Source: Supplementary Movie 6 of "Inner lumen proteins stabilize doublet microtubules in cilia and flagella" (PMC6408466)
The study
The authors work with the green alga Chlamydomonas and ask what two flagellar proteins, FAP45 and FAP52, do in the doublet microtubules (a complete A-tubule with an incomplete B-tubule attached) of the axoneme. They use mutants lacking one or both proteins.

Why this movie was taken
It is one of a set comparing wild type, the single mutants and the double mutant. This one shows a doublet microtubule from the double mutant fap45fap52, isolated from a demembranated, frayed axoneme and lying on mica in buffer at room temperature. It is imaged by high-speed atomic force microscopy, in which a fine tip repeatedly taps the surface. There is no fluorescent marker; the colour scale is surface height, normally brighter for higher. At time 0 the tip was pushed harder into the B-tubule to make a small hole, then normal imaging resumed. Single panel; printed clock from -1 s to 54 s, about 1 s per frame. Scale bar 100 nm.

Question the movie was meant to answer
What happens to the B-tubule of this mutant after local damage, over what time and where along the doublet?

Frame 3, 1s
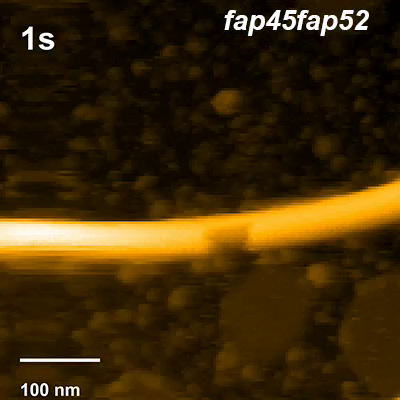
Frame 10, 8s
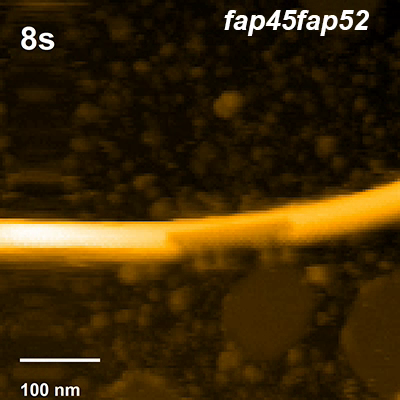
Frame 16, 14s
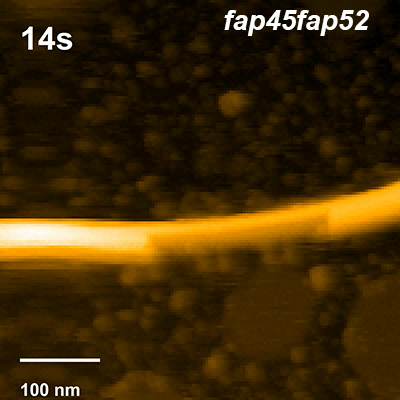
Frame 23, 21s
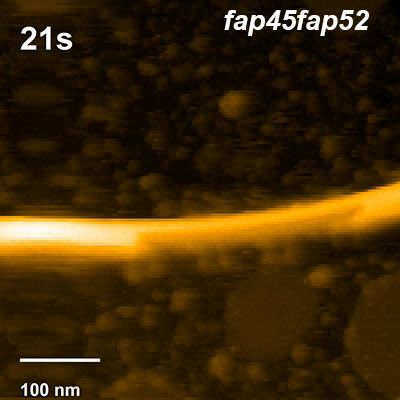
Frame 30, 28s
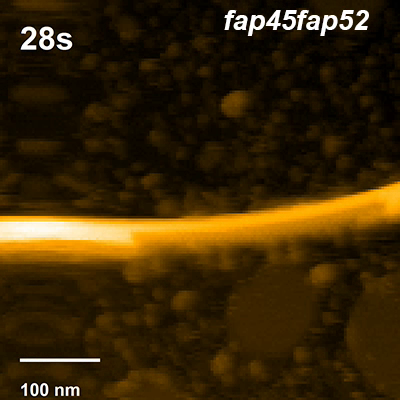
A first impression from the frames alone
B-tubule ends lose close to one tubulin dimer layer per scan, so the tip may set the pace. Both wound edges initially retreat about 7 nm per second. The stalled edge returns to about that pace, and the third edge advances by eye at a similar pace over 37-41 s. A tubulin dimer is 8 nm long and the movie takes about one scan per second, so the cut B-tubule gives up close to one dimer layer per scan. Two ends of opposite polarity and a third end of unknown origin share this pace, which suggests a common rate-limiting step. That step could be intrinsic, such as dimer release from a lattice held by the A-tubule. It could also be mechanical, with each tap pass removing only the newly exposed layer. The pauses show that a scan does not always remove a layer. This matters because genotype would then partly report resistance to tapping rather than spontaneous disassembly. The match is seen; the cause is inferred.

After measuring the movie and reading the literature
No fixed one-tubulin-per-scan pace at B-tubule ends
In this one movie the damaged wall of a mutant flagellar microtubule erodes at speeds that differ between its two ends and vary from zero to about 10 nm per second, so there is no shared rhythm of one tubulin layer per scan, although the movie cannot tell whether the scanning tip helps the loss along.

The decisive tests for cause cannot be run: no movie leaves a damaged doublet unscanned or varies force or frame rate. What follows concerns the pattern, in one doublet with two measurable ends.

The claim is that every cut end of the B-tubule gives up about one tubulin layer per scan, so the tip may set the pace. The erosion is real; the common pace is not. I corrected drift, straightened the doublet and tracked the ends. In the first four seconds they retreat 8.6 and 6.7 nm/s, as the first reader estimated. Then they part. From 5 to 13 s the left end slows to about 3.5 while the right exceeds 8. From 21 to 25 s the left stops while the right still loses 4 nm/s in the same scans. Later the left reaches 10. Steps of 5-11 nm occur at both ends together in only 5 of 28 frames. The third end is visible for three or four frames on a saturated patch, too short for a rate.

The scale may also mislead. An axial lattice on the doublets reads 9.7-9.8 nm by the bar in wild type and fap45, and weakly 9.7-9.95 here. If it is the 8 nm dimer repeat, 7 nm/s is about 0.7 dimer and the whole-run means are nearer 0.55.

I tested for stepping against simulated ends passed through the same pixels and tracker. Whole-layer steps would give locking of 0.61-0.90; the real value is 0.17. But my first version of this test used too sharp a tip. At the blur implied by the real edge width, independent loss of at most one layer per protofilament per scan also hides its lattice, and it fits the step distribution at least as well as unrestricted random loss. This goes against a clean rejection, so I reject only a shared, whole-layer clock.

Wild type, fap45 and fap52 (one movie each, 3 of 3) erode at 0-1 nm/s per end at the same printed cadence, so cadence alone does not set speed. The authors' mean of ten double-mutant doublets also decelerates, to about 1 nm/s per end by my reading, and they report no significant end asymmetry overall; the asymmetry here is one doublet's.

Whether tapping helps remains open. All imaging was at about 120 pN, and a reviewer raised force. Tip-driven removal is documented for biotin-streptavidin. That caution is general and already known; this movie neither shows nor refutes it.

Verdict: early rate confirmed, shared scan-set pace not supported, low interest.

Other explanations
1. Whole-layer removal once per scan at all ends (about 2%). For: early rates. Against: stalls, unequal ends, no locking.
2. Tip-assisted, probabilistic loss, at most about one dimer per protofilament per scan, genotype setting resistance (about 20% in this capped form; about 45% for any tip assistance; both overlap with the best explanation). For: every frame is tapped at about 120 pN; step distribution compatible; tip-driven removal known in another system. Against: needs the loss probability to change from near 0 to near 1 at one end while the other behaves differently; weak image proxies for scan disturbance do not correlate with step size (p=0.11-0.78).
3. Wholly spontaneous loss (about 30%, overlapping with the best explanation). For: ends only, genotype order. Against: never tested unscanned; simple Poisson dimer steps fit worse than the capped model.
4. Measurement artefact for the retreat itself (under 5%). The stalled edge is steady to 0.5 nm. The 3.33 nm raw pixel does leave a 6.67 nm phase signal (0.33), so some apparent 7 nm steps are pixel steps.

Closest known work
Nearest: PMC6408466 (opened), same experiment; plots summed length and reports no end asymmetry. Left as new are only per-end rates of one doublet and a negative whole-layer locking test.
PMC7496922 (opened in passages): HS-AFM tip removes streptavidin from biotin depending on line rate and set point; same concern, different system, and has the controls missing here.
PMC5522458 (opened in passages): HS-AFM of gliding microtubules and protofilaments; no damage-retreat measurement in those passages.
PMC7611741 (listing only, not opened): motors remove tubulin from the lattice.
Searches found no report of scan-locked tubulin loss in doublets; limited to open-access titles and abstracts.

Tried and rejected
My first lattice test used 3 nm blur and seemed to disfavour any one-layer model. Repeating it at 5 and 8 nm, after measuring an edge width equivalent to about 6.5 nm, showed it only rejects whole-layer stepping; I withdrew the stronger reading, and the argument that steps above 13 nm break a one-layer cap. The real edge width includes raggedness, so 6.5 nm is an upper estimate of tip blur. Image proxies for scan disturbance: none significant, weak test. The 9.7 nm lattice was checked against video blocks and resampling: off 10 nm, absent from background, phase moves in WT and fap45. In fap52 the 8.0 nm signal equals 8 px with fixed phase, so it is unusable; if genuine it would show that movie's bar is right. Third edge tracking failed in deep bands.

